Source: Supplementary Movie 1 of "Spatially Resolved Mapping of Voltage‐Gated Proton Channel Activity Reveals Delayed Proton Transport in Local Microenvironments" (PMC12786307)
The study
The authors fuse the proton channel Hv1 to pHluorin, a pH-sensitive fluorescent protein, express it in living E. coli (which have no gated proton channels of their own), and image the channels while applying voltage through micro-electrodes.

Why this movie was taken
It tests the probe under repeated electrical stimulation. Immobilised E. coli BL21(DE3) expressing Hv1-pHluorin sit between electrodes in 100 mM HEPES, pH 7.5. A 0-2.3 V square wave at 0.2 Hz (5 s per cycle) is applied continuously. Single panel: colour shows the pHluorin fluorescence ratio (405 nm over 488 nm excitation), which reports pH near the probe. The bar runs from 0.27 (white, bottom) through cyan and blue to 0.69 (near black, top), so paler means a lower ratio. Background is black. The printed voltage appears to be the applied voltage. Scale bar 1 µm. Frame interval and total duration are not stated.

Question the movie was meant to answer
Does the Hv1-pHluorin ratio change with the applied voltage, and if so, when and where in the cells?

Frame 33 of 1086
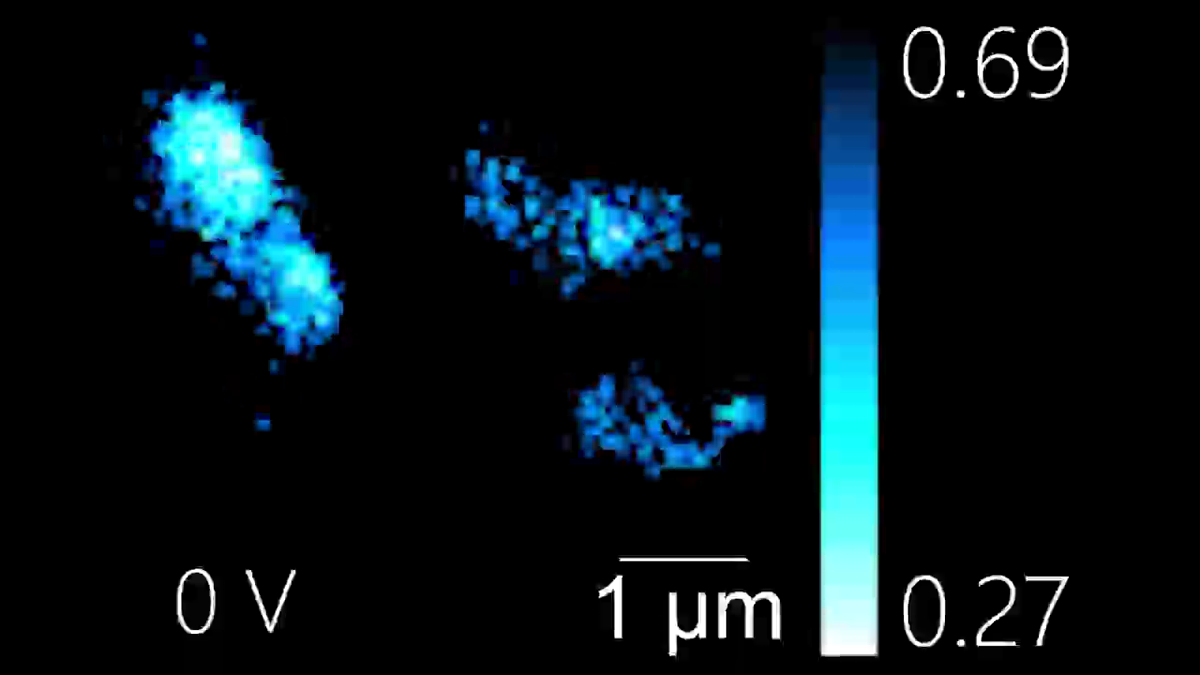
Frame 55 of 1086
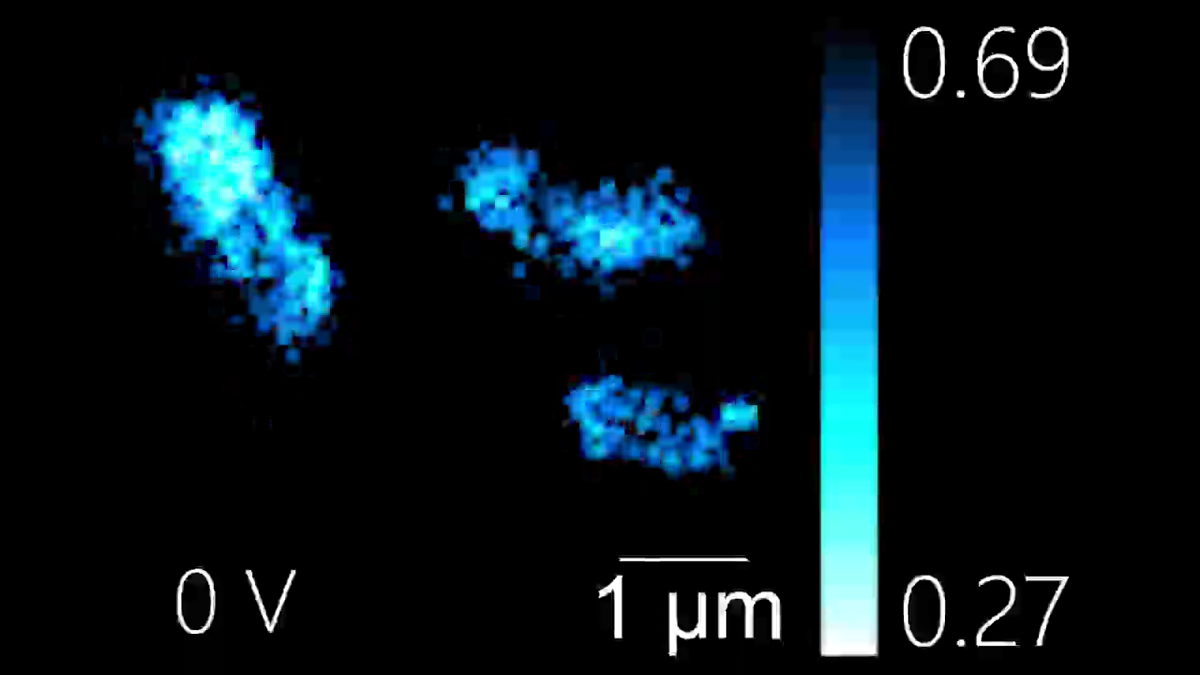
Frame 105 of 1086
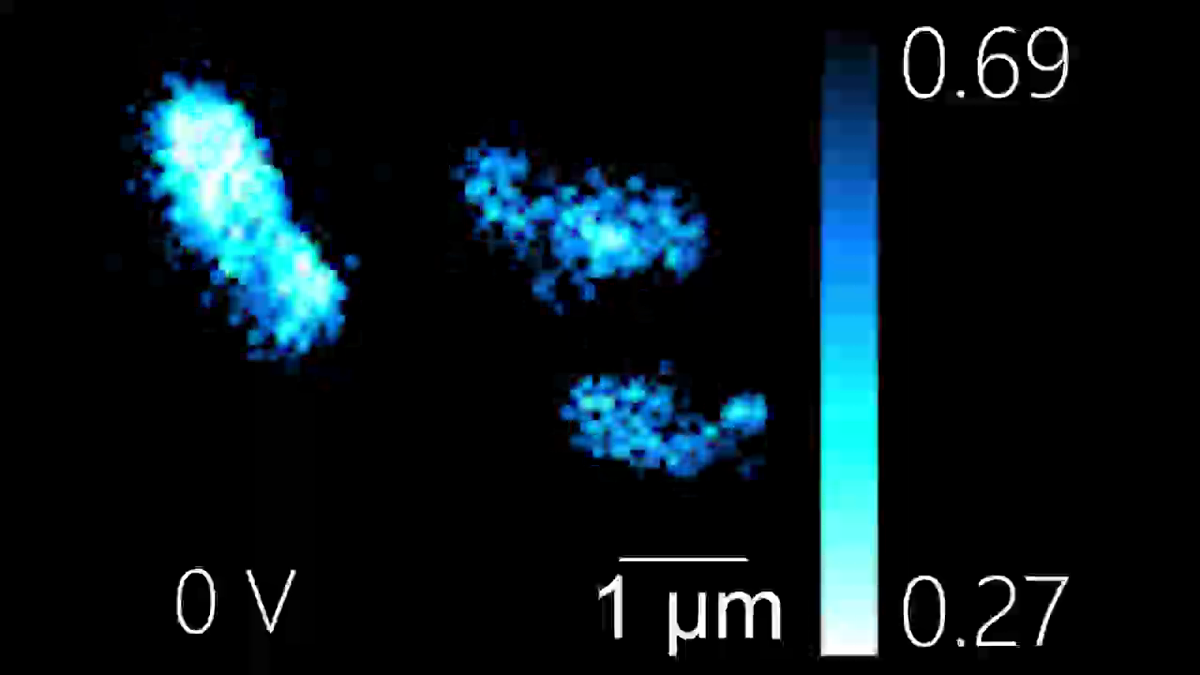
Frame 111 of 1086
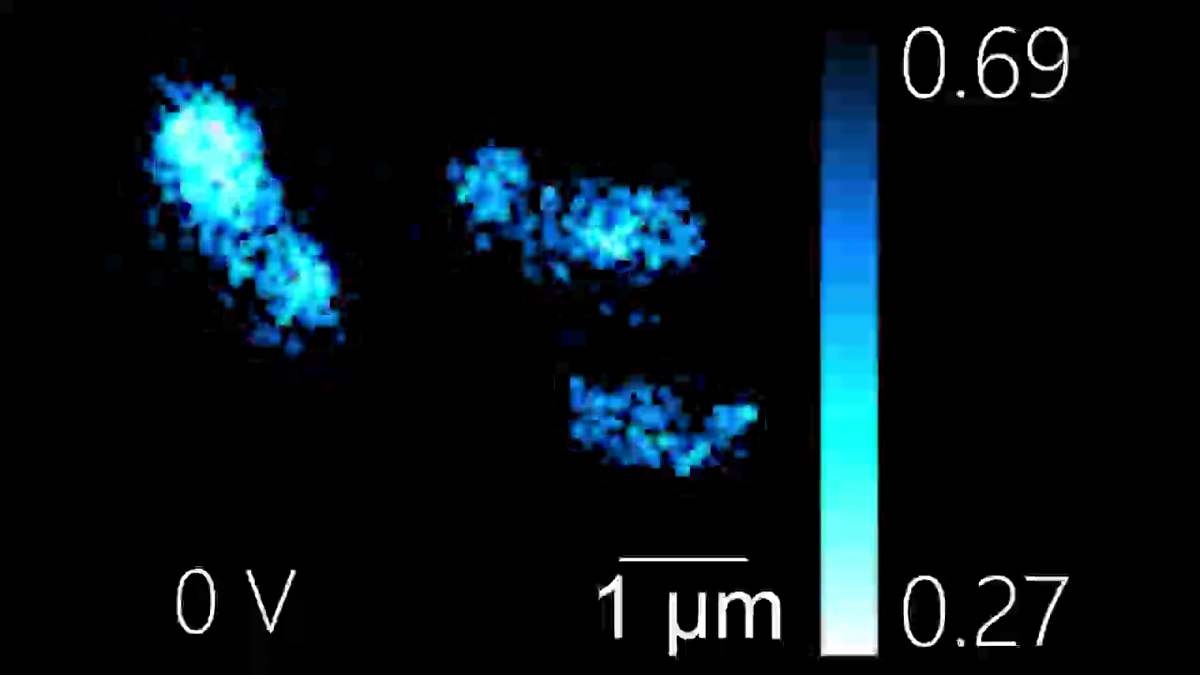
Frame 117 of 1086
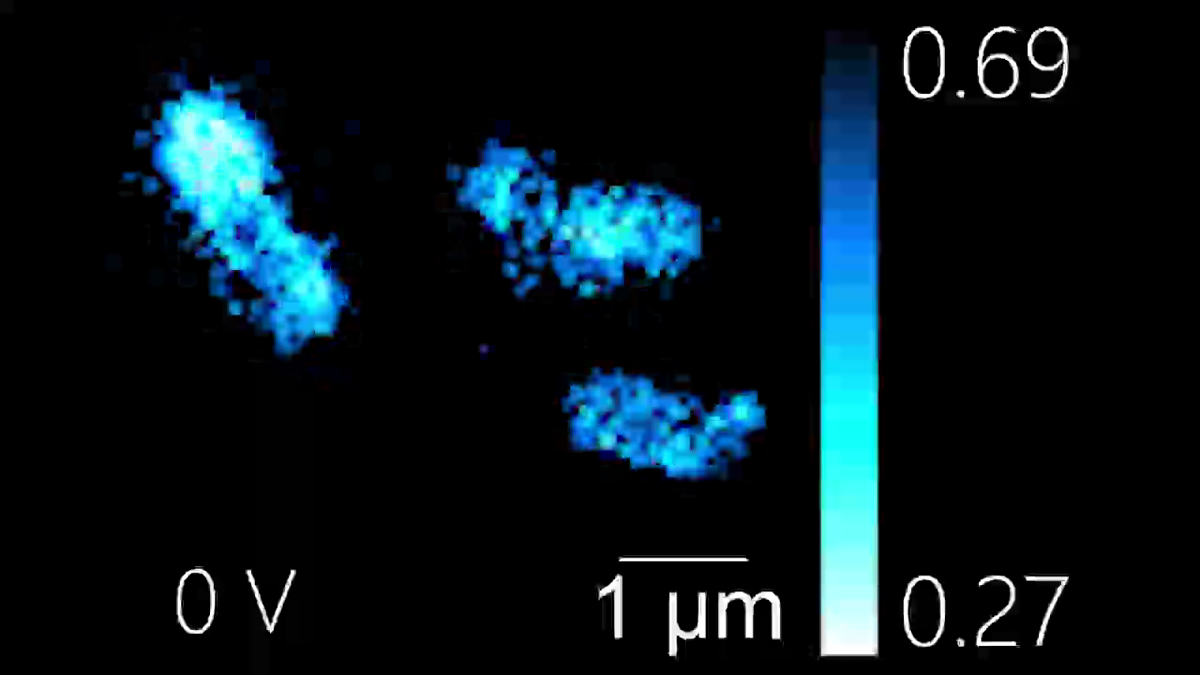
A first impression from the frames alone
The 0 V resting ratio ratchets upward each cycle, and the gain is made during 2.3 V. The notes read the core's end-of-0 V ratio as about 0.34, 0.40, 0.50 and 0.60, and its end-of-2.3 V ratio as about 0.44, 0.53, 0.63, then off scale. Within each 0 V phase the core falls or levels off; it does not drift upward. Light-driven bleaching should act in both phases, so a gain confined to 2.3 V points to something voltage-linked: a proton deficit that leak and metabolism cannot refill in 2.5 s, slow loss of proton motive force, or accumulating electrode products. Bleaching could still hide beneath the 0 V recovery. If the ratchet is a pH change, the bacterium is integrating its stimulation history.

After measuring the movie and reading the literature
Resting signal climbs each pulse; cause undecided
In all three bacteria in view the pH-probe ratio ends each rest between voltage pulses higher than before, but the movie cannot tell a lasting effect of the pulses from steady fading of the probe over an unsubtracted background.

The tests that would decide the cause cannot be run: there are no raw 405 and 488 traces, and 0 of 3 movies shows both lasers without voltage.

The ratchet itself is real. In 3 of 3 cells the ratio at the end of rest rises from one 0 V phase to the next; 1517 of 1520, 950 of 951 and 541 of 541 unclipped blocks rise in the first step. The left core reads 0.34, 0.41, 0.50, 0.62. The one cell of Movie 3 does the same: 0.46, 0.60, 0.77. Late cycles on the right are clipped.

The ratio does keep falling or level off during rest. But it does not follow that the gain is made by voltage. A recovery of 1-2 s laid over a smaller, constant rise also falls throughout rest. Constant drift and drift limited to 2.3 V fit the core equally, and simulations of the two cannot be separated.

A constant drift has a plain source. Fig 1D, apparently the same field, shows an off-cell ratio near 1, so background was left in, and the cell trace creeps toward it. A fading probe would drift that way, and the probe fades quickly in Movie 2 and Fig 3C, at a light dose that may differ. In the first cycle, blocks that start equal end equal in all three cells.

Several results go against simple fading. The inferred loss slows in later cycles, one loss rule does not hold across cycles, rates differ two-fold between regions, and the mixture model clearly wins in one of three regions. Most important, two plotted experiments, Figs 2E and 3H, stay nearly flat for about 5 s before voltage and ratchet afterwards, and the inhibitor trace stays near level. These are different cells of unknown brightness. Even so, in Fig 2E the ratio also climbs within a rest phase, so that drift is not confined to voltage-on.

I put fading at about 45% and a pulse-started, Hv1-linked change at about 42%; true pH memory is about 20%. What is seen is rising troughs in three cells; the cause is untested.

The rise is already plotted in Figs 1D, 2B, 2E and 3H, and I found no comment on it. Supplementary figure images could not be opened. Ratio errors from background are known for Fura-2. A lasers-on, voltage-off run with raw traces would settle it.

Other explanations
1. Pulse-started, Hv1-linked cumulative change (pH, proton motive force or damage), about 42%. For: two plotted experiments with a pre-voltage period, Figs 2E and 3H, are nearly flat before voltage; the one 2GBI trace and the one bare pHluorin trace do not ratchet; TMRM falls over cycles in Fig 2B, though dye bleaching could do that. Against: no raw channels; in Fig 2E the ratio also climbs inside a rest phase (about 0.75 to 0.85), so drift there is not confined to voltage-on; the no-voltage periods are short, from other cells of unknown brightness and laser dose.
2. Incomplete 2.5 s recovery alone, about 7%. Drift-free single-relaxation models fit far worse in 3 of 3 regions; a second slow component was not tested.
3. Focus drift or electrode products, about 6%. Raw channels missing; loss of the response under 2GBI argues against a direct electrode effect.
4. Label or display error: rejected as the cause. Rise seen in unclipped blocks of 3 of 3 cells and in Movie 3.

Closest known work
Nearest: PMC12786307 (source, opened) already plots the ratchet in Figs 1D, 2B, 2E and 3H. What is left as new is only the per-cell count in Movie 1 and the demonstration that the trace cannot place the drift in the 2.3 V phase.
PMC7322130 (opened, passages): poor background handling and unequal bleaching distort Fura-2 ratios; same kind of error, different dye and cells.
PMC6511025 (opened, passages): 2.5 s electrical stimulus on bacteria with membrane-potential imaging; no Hv1, no pH ratio, no ratchet in the passages read.
De-la-Rosa 2016 (not opened; abstract in supplement): Hv1 currents deplete protons locally, in patch clamp.

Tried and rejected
Drift-free relaxation. Timing of drift from fit quality: simulations show it is undecidable here. My own argument that trough steps grow, and so favour fading, does not hold generally: core means give +0.07, +0.09, +0.12, but left-rod blocks give 0.093, 0.080, 0.112, so I dropped it. A single fading rate for all regions fails in later cycles. First calibrations of Movie 3 and of the labels were wrong and replaced; a check gave no output and was rerun as 28.

